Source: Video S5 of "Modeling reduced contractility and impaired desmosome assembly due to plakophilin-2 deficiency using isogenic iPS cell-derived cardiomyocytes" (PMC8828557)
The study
From a patient with arrhythmogenic cardiomyopathy carrying a heterozygous frameshift mutation in PKP2 (the gene for the desmosome protein plakophilin-2), the authors used CRISPR/Cas9 to make iPS cell lines of the same genetic background but different PKP2 genotypes. They turn these into cardiomyocytes, compare them, and test gene replacement.

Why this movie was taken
It is part of the gene replacement test. The cells are NHEJ-tdT cardiomyocytes: both PKP2 alleles carry a frameshift deletion, and tdTomato is fused to the end of desmoglein-2, a desmosomal cadherin, at one endogenous DSG2 allele. They were transduced with AAV2-PKP2, a virus carrying FLAG-tagged full-length human PKP2 under a CMV promoter. Single panel of live cells: grey is bright-field, red is desmoglein-2-tdTomato. Images every 30 min, described as 1 to 4 days after transduction. The printed clock starts at 00:00 and reads 003:22:00 at the end, apparently days:hours:minutes; whether zero is transduction or the start of imaging is not stated. No scale bar is visible in the first or last frame.

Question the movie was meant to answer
After PKP2 delivery, does the amount or location of the desmoglein-2 signal in these cells change over time, and if so, where and when?

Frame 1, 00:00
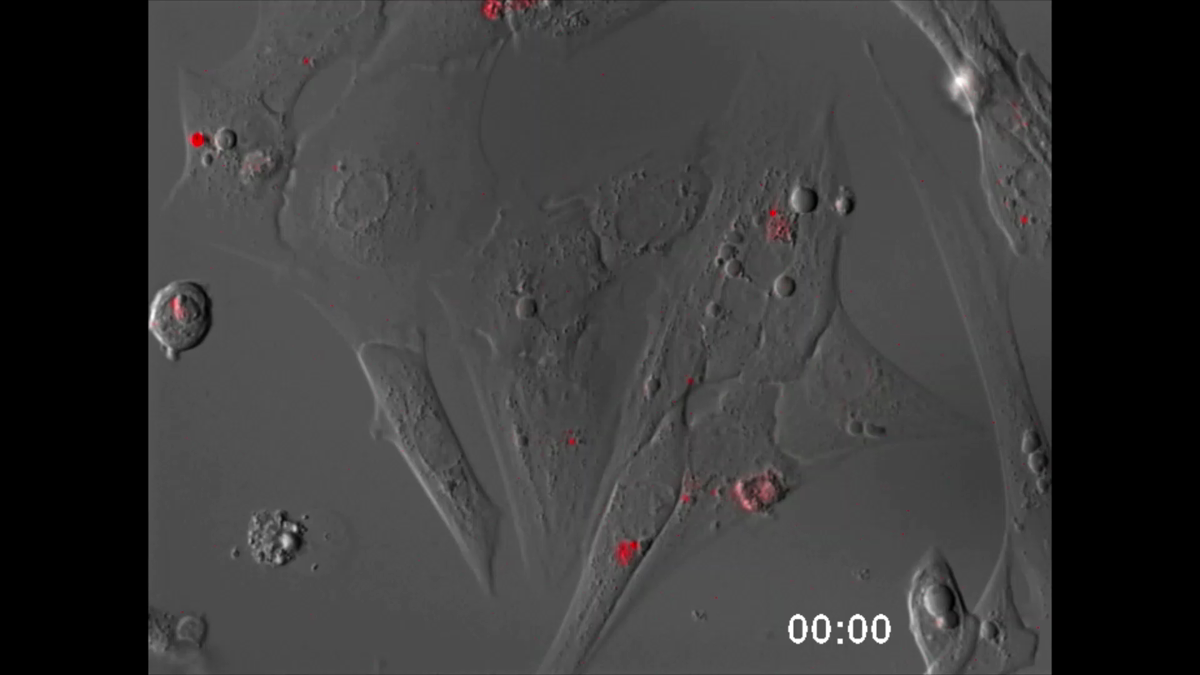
These cardiomyocytes should be held together by desmosomes. In these junctions, desmoglein-2 and desmocollin-2 from neighbouring cells bind across the gap, while plakoglobin and plakophilin-2 link their tails to desmoplakin and so to desmin filaments, letting the contacts bear the pull of each beat. In mouse embryos, removing plakophilin-2 abolishes desmosome formation (PMC12651295). Here both PKP2 alleles are frameshifted, so the anchor is probably missing or nonfunctional, and unanchored cadherin may be internalised and degraded. AAV2-PKP2 supplies a working copy, which needs time for viral entry, second-strand synthesis and expression. Desmoglein-2-tdTomato, made from one DSG2 allele, reports whether the cadherin then accumulates at junctions.

At the start, the cells touch without visible desmosomal assembly: bright-field shows thin, spread cells with clear shared borders, especially in the central group, yet those borders carry no continuous tdTomato line. The signal sits instead in scattered puncta and a few compact clumps within cell bodies, some beside nuclei or vacuoles, probably endosomes or lysosomes holding internalised or undelivered cadherin; some of it may be autofluorescence. A granular, apparently dead cell remnant lying alone on the bare ground carries no signal, which makes it a useful reference for later. So contact exists already, and what appears to be lacking is stable desmoglein-2 there.

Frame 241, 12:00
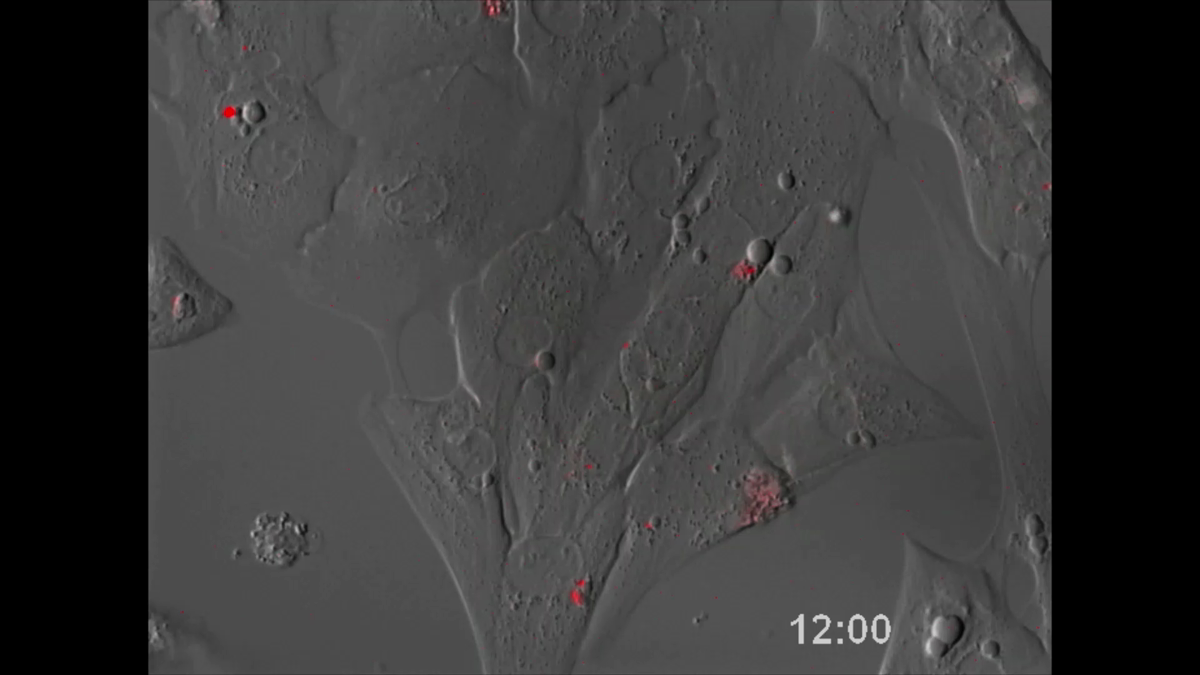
During this first half-day, the cardiomyocytes remake their contacts without putting visible desmoglein-2 into them. Spreading cells fill most of the open space in the upper part of the group, and the isolated spindle-shaped cell becomes apposed to its neighbours within the first hours, then broadens. Actin-driven protrusion and N-cadherin adhesion, which need no plakophilin-2, could account for this.

Neither new nor old borders gain a continuous tdTomato line, and the signal across the sheet does not rise at all. The same clumps and puncta persist and travel with their cells, often beside vacuoles, which fits a slow lysosomal or late endosomal store, although long-lived tdTomato or autofluorescence would look similar. With the movie labelled Day 1, plakophilin-2 has probably not yet accumulated enough to anchor the cadherin, but its level is not shown. More contact alone is therefore not enough.

The rounded, signal-bearing cell at the left edge flattens between about 10 and 12 h, so it is alive, and its signal is a store inside a living cell.

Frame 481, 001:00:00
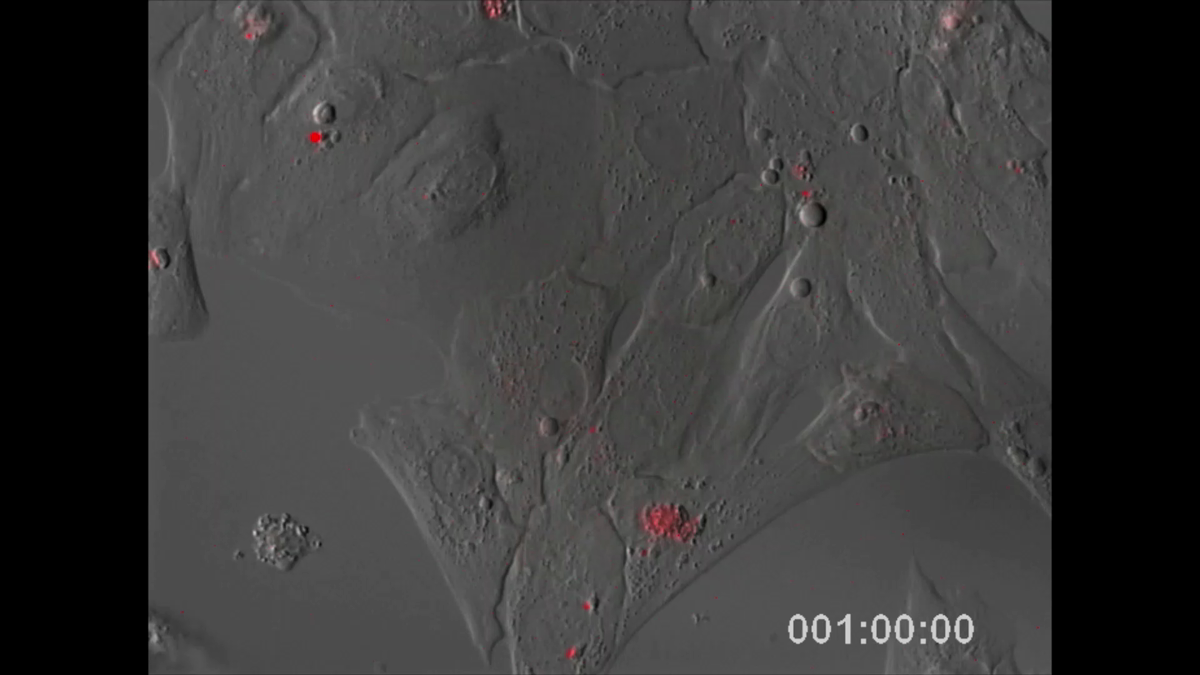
Desmoglein-2 begins to rise, and it does so inside cells rather than at borders. From about 16 h, fine tdTomato puncta and a faint haze appear around the nucleus of the left central cell and then in its neighbours; by 24 h the part of the sheet with detectable signal has roughly doubled, from about 4% to 9%. Because signal was flat over the first half-day, this is the earliest possible response, as if new plakophilin-2 were starting to slow cadherin turnover. But the granular dead remnant on the bare ground also gains a trace, so rising autofluorescence or taken-up material may contribute, and plakophilin-2 is not shown.

No continuous border line forms, while contacts come apart as readily as they form. Cells spread across the open ground on the right, but between about 14 and 18 h gaps open within the central group, including one beside the triangular cell. Their smooth, concave edges suggest that actomyosin tension is separating weakly held neighbours, although ordinary migration could do the same. That gap has largely closed by 24 h, while narrow slits remain beside the elongated central cell.

The largest clump leaves the cell margin, rounds up by 16–18 h, then flattens further inside the group. It may be a lysosome-rich region or engulfed cell debris.

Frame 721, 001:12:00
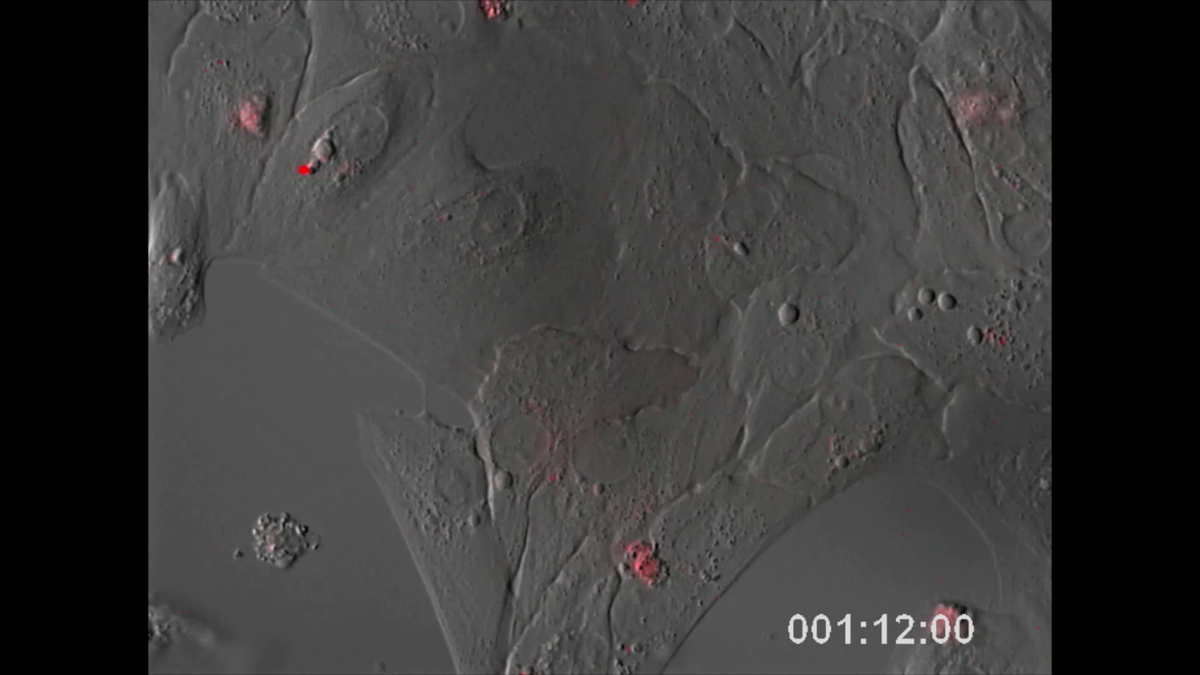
The rise in desmoglein-2 continues, and part of it now gathers near a contact. In the two apposed central cells, puncta beside their shared border and one nucleus persist through the interval, and by 36 h they include fine, branching streaks between the two nuclei. Around them a weak haze fills the left central cell and spreads to its neighbours, so that about 16% of the sheet carries detectable tdTomato, against 9% at 24 h. Restored plakophilin-2 could be retaining cadherin, although its level is not shown. The ridge separating these cells has faded by 34–36 h, so the streaks could mark an overlapping contact or a perinuclear Golgi or endosomal pool. A second faint group of puncta gathers below the right-hand nucleus, within the cytoplasm, consistent with cadherin in transit.

Most borders still lack tdTomato, so any junctional response is local. The slits beside the elongated cell close by about 30–32 h, before any continuous desmoglein-2 line appears, again showing that apposition does not need one. The largest clump becomes more compact and vacuole-rimmed but stays intracellular, more like a degradative store than a junctional source.

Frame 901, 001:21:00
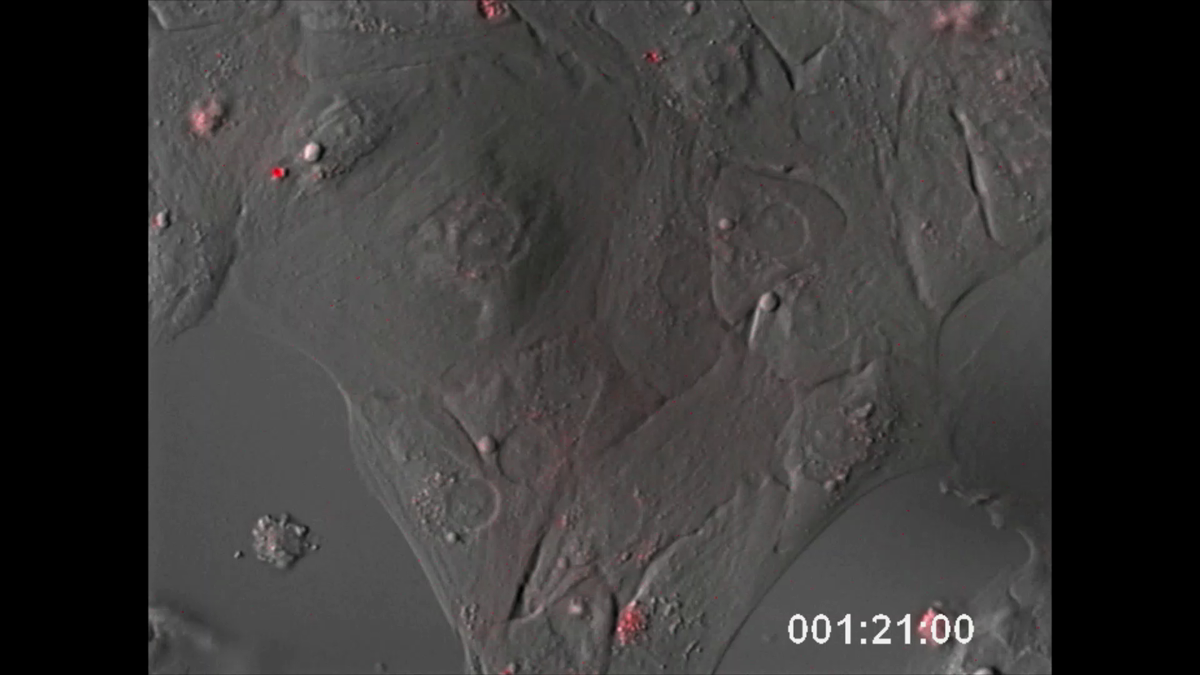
The desmoglein-2 pool keeps growing and spreads through the central cells, but does not yet become a junction. Branching streaks beside the left-hand central nucleus last the whole interval, so they are a real structure. The second nucleus shifts away while the streaks stay near the first, which favours a Golgi or endosomal pool over a fixed contact, though an overlapping border remains possible. The tdTomato haze strengthens across several central cells more than in the large cell above them, and signal over the sheet rises by roughly half or more. The frame at 21:00 itself is out of focus and exaggerates the haze, but the increase is already clear in the sharper frames before it. It could be cadherin in the ER or over the surface, as expected if plakophilin-2 is slowing its turnover, but autofluorescence could contribute.

Meanwhile the layer knits together on one side and opens on the other. The triangular cell joins the sheet above by about 18–19 h on this day's clock, forming a smooth concave edge typical of shared actomyosin tension, while cells at the right withdraw and expose open ground. Neither the new joint nor most older borders show a continuous desmoglein-2 line.

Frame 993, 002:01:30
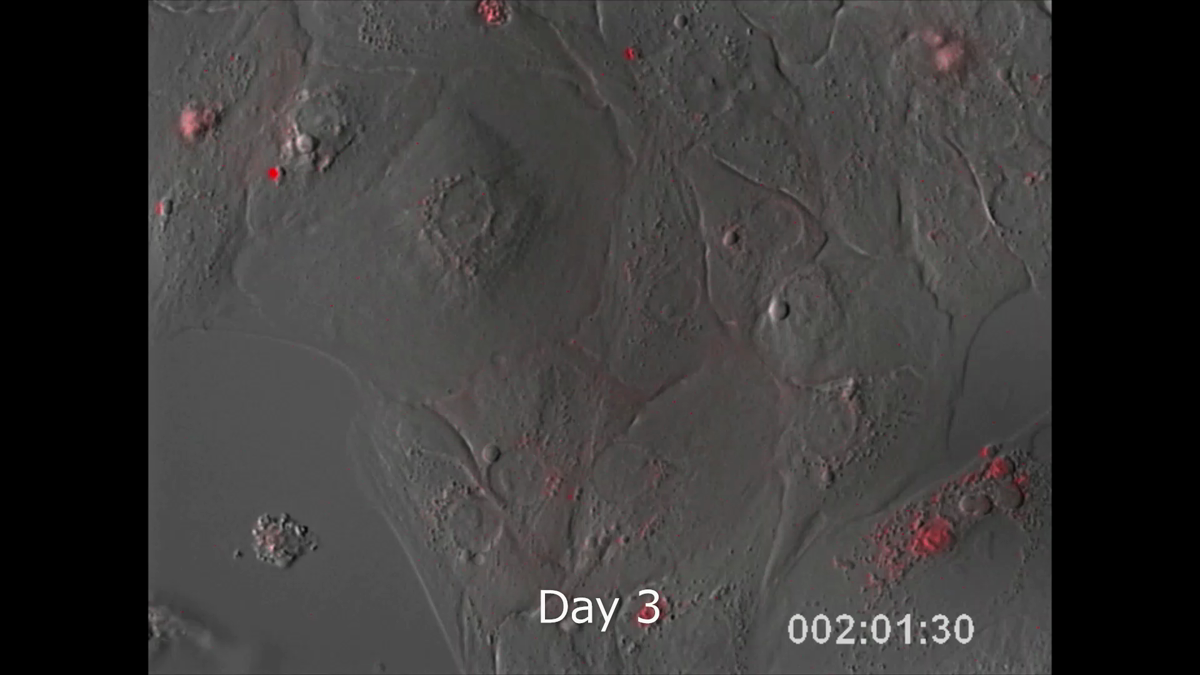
Desmoglein-2 is becoming slightly easier to see at some contacts, though mostly still inside cells. By 002:01:30, faint tdTomato traces the upper edges of the central pair and parts of the margin of the angular cell above and to their right. Similar traces come and go from about 22:30 on day 1's clock, so they may be early, unstable clusters retained by new plakophilin-2, or thin overlaps and focus changes. The puncta beside the central nuclei become more distinct, consistent with a growing trafficking or endosomal pool.

The brightest addition is not new desmoglein-2 synthesis here: between 21:30 and 22:30, a large vacuolated cell spreads in across the open ground on the right, carrying a band of bright granules. A rounded, signal-rich clump stays at its margin until about 00:30, then lies flattened within the granular cytoplasm, probably engulfed debris or a cell fragment. These granules look lysosomal, with autofluorescence possible, and the cell's leading edge carries no continuous tdTomato line.

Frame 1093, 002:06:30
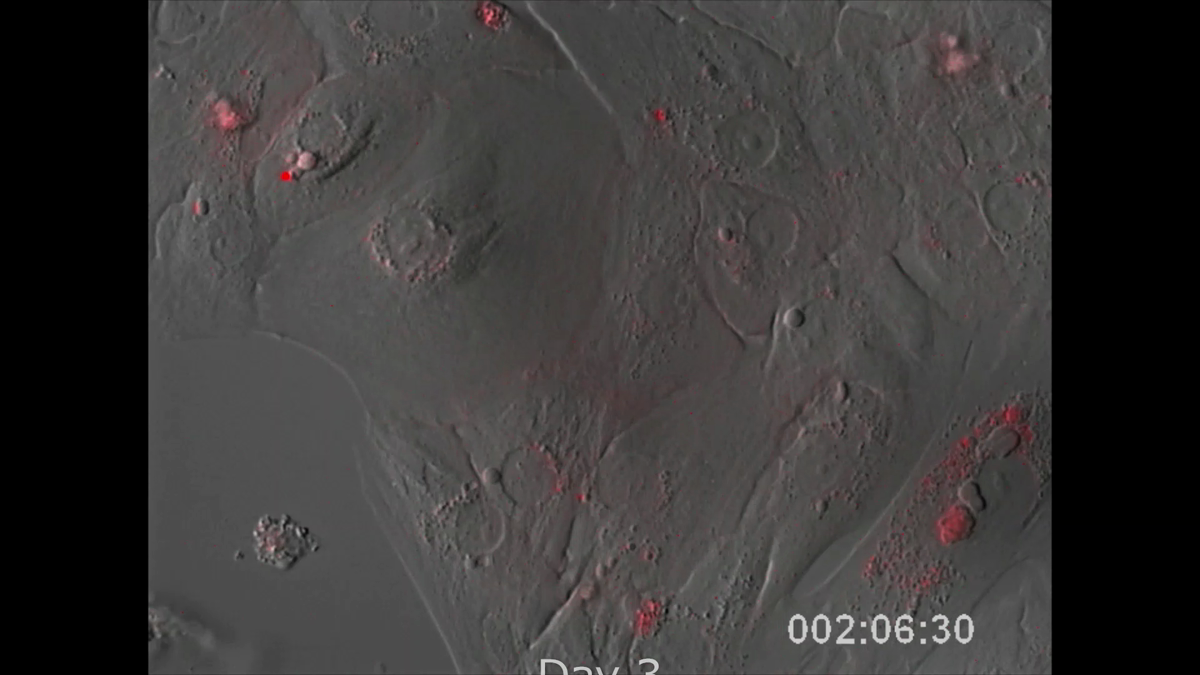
Desmoglein-2 shows hints of a pool at the cell margins, but still no stable junctional line. The faint tdTomato outline of the angular cell recurs as that cell changes shape, and at 06:30 it traces parts of the rounded lower margin. This suggests cadherin carried with the membrane, perhaps partly retained by new plakophilin-2, although a folded edge could look similar. Where the large cell meets the central pair, the earlier edge trace blurs into a diffuse band, more like overlapping, signal-bearing cytoplasm or membrane than a fixed desmosome. Puncta remain beside the central nuclei, so the intracellular pool persists.

The vacuolated cell shows how easily contacts here give way: around 03:00 it has pulled back, leaving a beaded strand typical of a retraction fibre, and by 04:00 it has spread back against its neighbours. By 06:30 the open ground above it has closed. Its bright granules spread and regroup with the cell while its edge stays unlabelled, supporting a lysosomal store rather than junctional delivery.

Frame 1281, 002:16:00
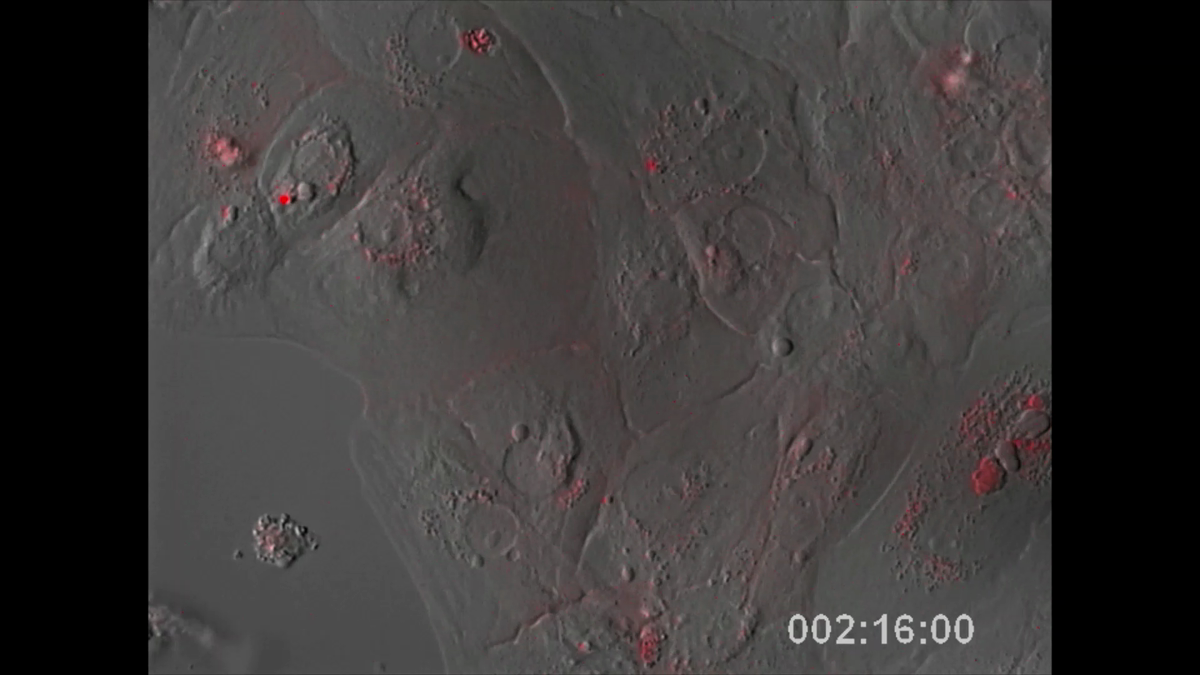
Desmoglein-2 is now drawing toward some borders. Where the large cell meets the central pair, the diffuse tdTomato band persists faintly and from about 14:00 to 16:00 narrows into a thin, beaded arc along the upper edge of the left central cell. A weaker trace follows the large cell's right-hand margin. At the upper left, a broad haze gathers along the border between the left-hand cell and its oval, vacuole-bearing neighbour. This is as expected if new plakophilin-2 is tethering cadherin to plakoglobin and desmoplakin, but overlapping membranes could also give a band or arc, and neither plakophilin-2 nor the clusters' stability is shown. The angular cell's sharp lower edge carries little signal, so a pronounced cell edge alone does not produce the line.

Intracellular signal rises too: granules around the large cell's nucleus, and from about 11:00 beside its upper-left neighbour's nucleus, become more labelled. Cadherin traffic through Golgi or endosomes probably contributes, though lysosomal turnover or autofluorescence could also; the dead remnant on the bare ground has become faintly labelled as well. Many borders remain unlabelled, and the small cell at the free edge on the left draws in by 16:00, so contacts are still being remodelled.

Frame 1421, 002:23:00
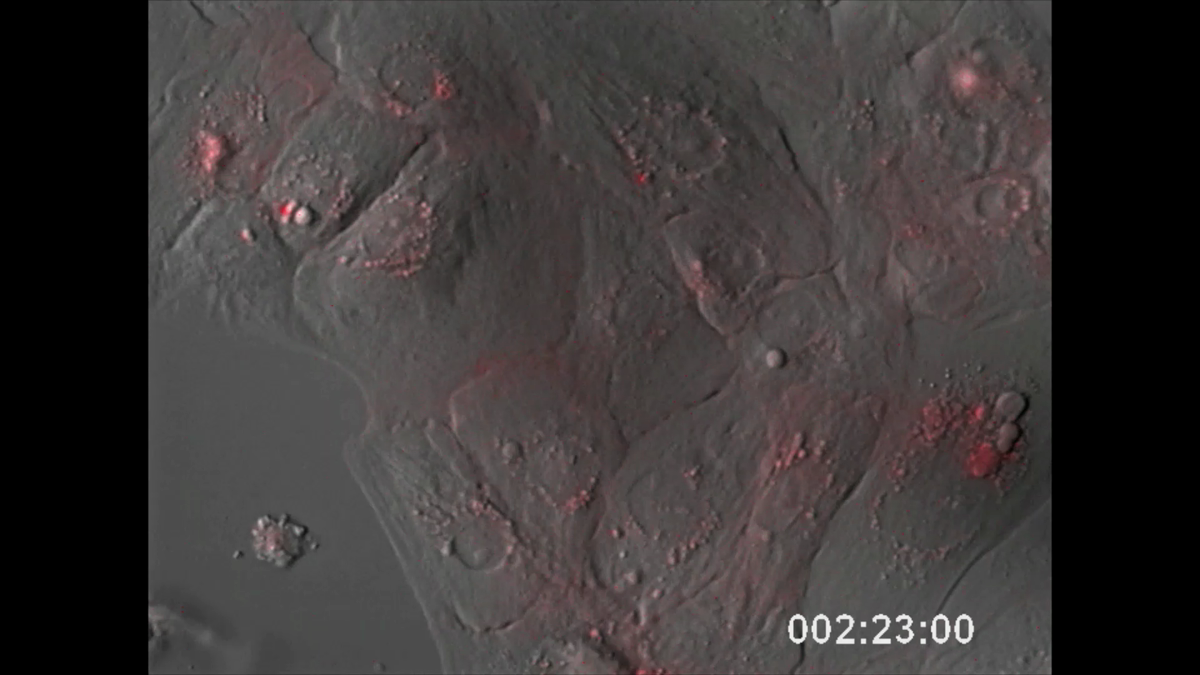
Desmoglein-2 is accumulating more broadly where the central cells meet, and small clusters appear within one contact. The thin arc on the left central cell's upper edge fades at 18:00–19:00, returns by 20:00, and carries a bright bead at about 21:30–22:30. At 23:00 it looks like a wider band, but that frame is out of focus and spreads the signal. Streaky tdTomato also strengthens from about 19:30 between these cells' lower ends and along the right-hand one. At the upper left, the haze along the border between the left-hand cell and its oval neighbour grows into a clear but still diffuse band. New plakophilin-2 is probably helping cadherin persist at the surface in overlapping membranes or immature clusters, although cytoplasmic cadherin could add to this.

The response remains uneven. The large cell's groove with its upper-left neighbour lengthens and deepens without a tdTomato line, probably because the two cells are thickening or pulling on a contact that lacks visible desmoglein-2. The vacuolated cell's granules regroup around its vacuoles as ground opens above it, again fitting a lysosomal store.

